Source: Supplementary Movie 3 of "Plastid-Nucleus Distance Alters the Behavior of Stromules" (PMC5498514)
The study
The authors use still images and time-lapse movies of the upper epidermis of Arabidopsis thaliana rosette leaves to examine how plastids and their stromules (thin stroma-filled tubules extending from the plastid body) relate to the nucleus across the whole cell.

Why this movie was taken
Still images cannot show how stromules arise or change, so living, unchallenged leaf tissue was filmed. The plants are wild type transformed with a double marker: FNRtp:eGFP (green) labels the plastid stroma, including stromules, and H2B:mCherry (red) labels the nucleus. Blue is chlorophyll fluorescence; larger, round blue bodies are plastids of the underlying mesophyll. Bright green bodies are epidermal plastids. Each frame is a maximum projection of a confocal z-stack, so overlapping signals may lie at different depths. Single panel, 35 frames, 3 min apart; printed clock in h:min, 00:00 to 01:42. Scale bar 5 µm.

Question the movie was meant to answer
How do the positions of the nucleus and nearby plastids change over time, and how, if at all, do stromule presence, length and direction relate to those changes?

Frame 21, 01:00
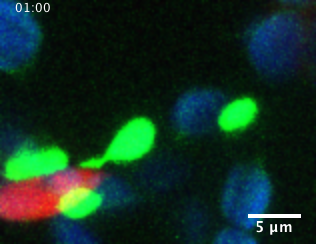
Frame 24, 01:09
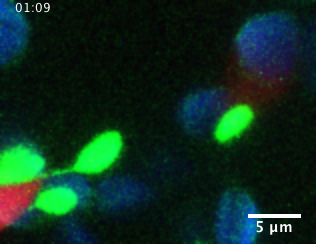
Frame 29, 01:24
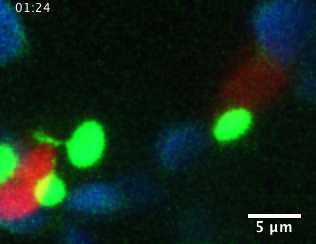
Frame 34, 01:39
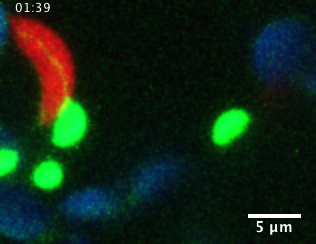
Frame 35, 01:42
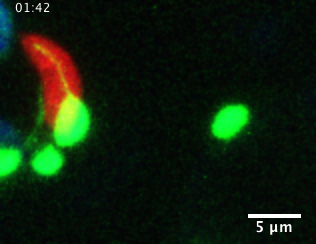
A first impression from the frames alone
A new stromule lies along the nucleus's new path before the nucleus takes it. Seen: by 01:24 this plastid's new side stromule points away from the old line of travel, past the nuclear tip. The nucleus then leaves the old line and turns along a similar course. The tip projects past the front at 01:30 and 01:36, and the nucleus overtakes it at 01:33 and 01:39. Earlier, stromules appeared during or after nuclear departure, so the order is reversed here. Inference: the stromule may report a cytoskeletal track that the nucleus uses next, or may help choose it. From other work, stromules can follow microtubules and anchor on actin. One turn in one cell cannot separate guidance from a shared track.

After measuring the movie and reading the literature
Stromule turns with the nucleus, not clearly before it
In one leaf cell, as the nucleus swung onto a new path, a thin tube from a neighbouring plastid swung round with it, sometimes poking about a micrometre ahead and sometimes lagging, so the tube did not clearly mark the path in advance.

The test that the guidance idea needs came out against it, and the decisive ones cannot be run here. The stromule's angle is within 45° of the next nuclear step in only 3 of 7 frames, or 2 of 7 with a lower nuclear threshold, against about 1.75 expected by chance. All of this is one stromule, one turn, one cell; cytoskeletal labels, laser cutting and faster filming are absent.

What is seen: a new side stromule is real, and so is its seesaw with the nuclear front. The nucleus had come back along its old line by 01:18, before this stromule existed. At 01:21 the stromule is a 1.35 µm nub whose tip touches the nuclear end, which had by then left the old upper-right line, although its body was partly outside the image. At 01:24 the tube is 3.5 µm long and points 68° left of image-up; the nucleus instead moves slightly right of up for nine minutes and bends left only at 01:39. Meanwhile the stromule swings to 22°, toward the course of the nucleus.

The tip pokes out about 1 µm at 01:30 and 01:36 and lies within the nuclear outline at 01:33 and 01:39. These two leads survive a lower threshold; the 01:24 lead shrinks from 1.1 to 0.28 µm, with dim red signal beneath it.

The two tips move together best within the same interval (r=0.72, six steps, permutation p=0.03), and both back up at 01:42. A second stromule, trailing, rotates the same way. This favours a stromule held at or near the nucleus and re-aimed with it, but the tether is inferred. Against a rigid tether, the gap between the tips varies 0.6-2.0 µm, the lead changes sign, and the correlation with the stromule one step early (0.35-0.38) exceeds that one step late (0.06). A shared track therefore stays possible: the nucleus does cover the ground where the tips protruded. Movie 2's single comparable reversal shows no stromule ahead once the nucleus passes the plastids.

The paper already describes the coupling. Its note to this movie says stromules change direction and length according to nuclear movement, its Discussion proposes tips anchored at or near the nucleus, and Fig. 8B prints these frames with the protruding tip visible but unremarked. Kumar et al. report stromule-directed chloroplast movement and actin anchoring around nuclei; work on pavement-cell nuclei shows plastid-dependent and actin-parallel nuclear movement. What is left as new is a micrometre-scale protrusion in two frames.

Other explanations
1) Shared cytoskeletal track used by both (about 27%). For: from 01:30 the stromule lies inside the next nuclear outline; stromule extension along microtubules with actin anchoring is reported (PMC5815851); angle error is only 14-18° at 01:30. Against: 82-83° off at 01:24 and again at 01:33. Untested: no cytoskeletal marker.
2) Stromule guides or selects the nuclear path (about 3%). For: leads at 01:30 and 01:36, and early-shift r=0.35-0.38. Against: 2-3 of 7 direction hits where chance gives 1.75, wrong direction at 01:24, nuclear tip off the old line by 01:21, no leading stromule at the Movie 2 turn.
3) Projection, threshold or z-scan timing makes the whole apparent lead (about 10%; likely contributor at 01:24). For: maximum projection; nuclear steps up to 5.1 µm per 3 min; 01:24 lead falls from 1.1 to 0.28 µm with threshold; red haze. Against: channels recorded in single-track mode; 01:30 and 01:36 leads stay 0.85-0.93 µm at t40.
Drift and repeated frames excluded: every frame differs from its predecessor and removing drift correction changes little.

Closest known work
Nearest: PMC5498514 (source; opened): same cell and frames, stromules redirect with the nucleus. Left as new: only that the tip projects about 1 µm past the nuclear front in 2 frames.
PMC5815851 (Kumar 2018; opened at passages): stromules extend along microtubules, anchor on actin around nuclei, and their direction correlates with CHLOROPLAST movement. Differs: the chloroplast body, not the nucleus, moves; N. benthamiana.
PMC4911103 (opened at passages): pavement-cell nuclear avoidance depends on attached plastids, while 'parallel movement' follows actin bundles without plastids. Differs: passages read do not treat stromules.
Higa 2014 and Caplan 2015, cited in these papers, not opened. PMC10726010 (ER contact sites and plastid behaviour) seen only as a search result.

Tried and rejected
Nuclear centroid as a measure of the turn: rejected, nucleus cropped through 01:24. Front-third nuclear axis: unreliable while cropped. Automatic stromule tip failed at frame 34 (a check error); tips of 34-35 and the left stromule read by eye. Channel delay as the cause of the lead: rejected, single-track recording. Direction prediction: tested, 3 of 7 (t60) or 2 of 7 (t40) within 45°, not above chance. Randomised angles over many turns: not possible, one turn. Lower plastid's stromule not measured.

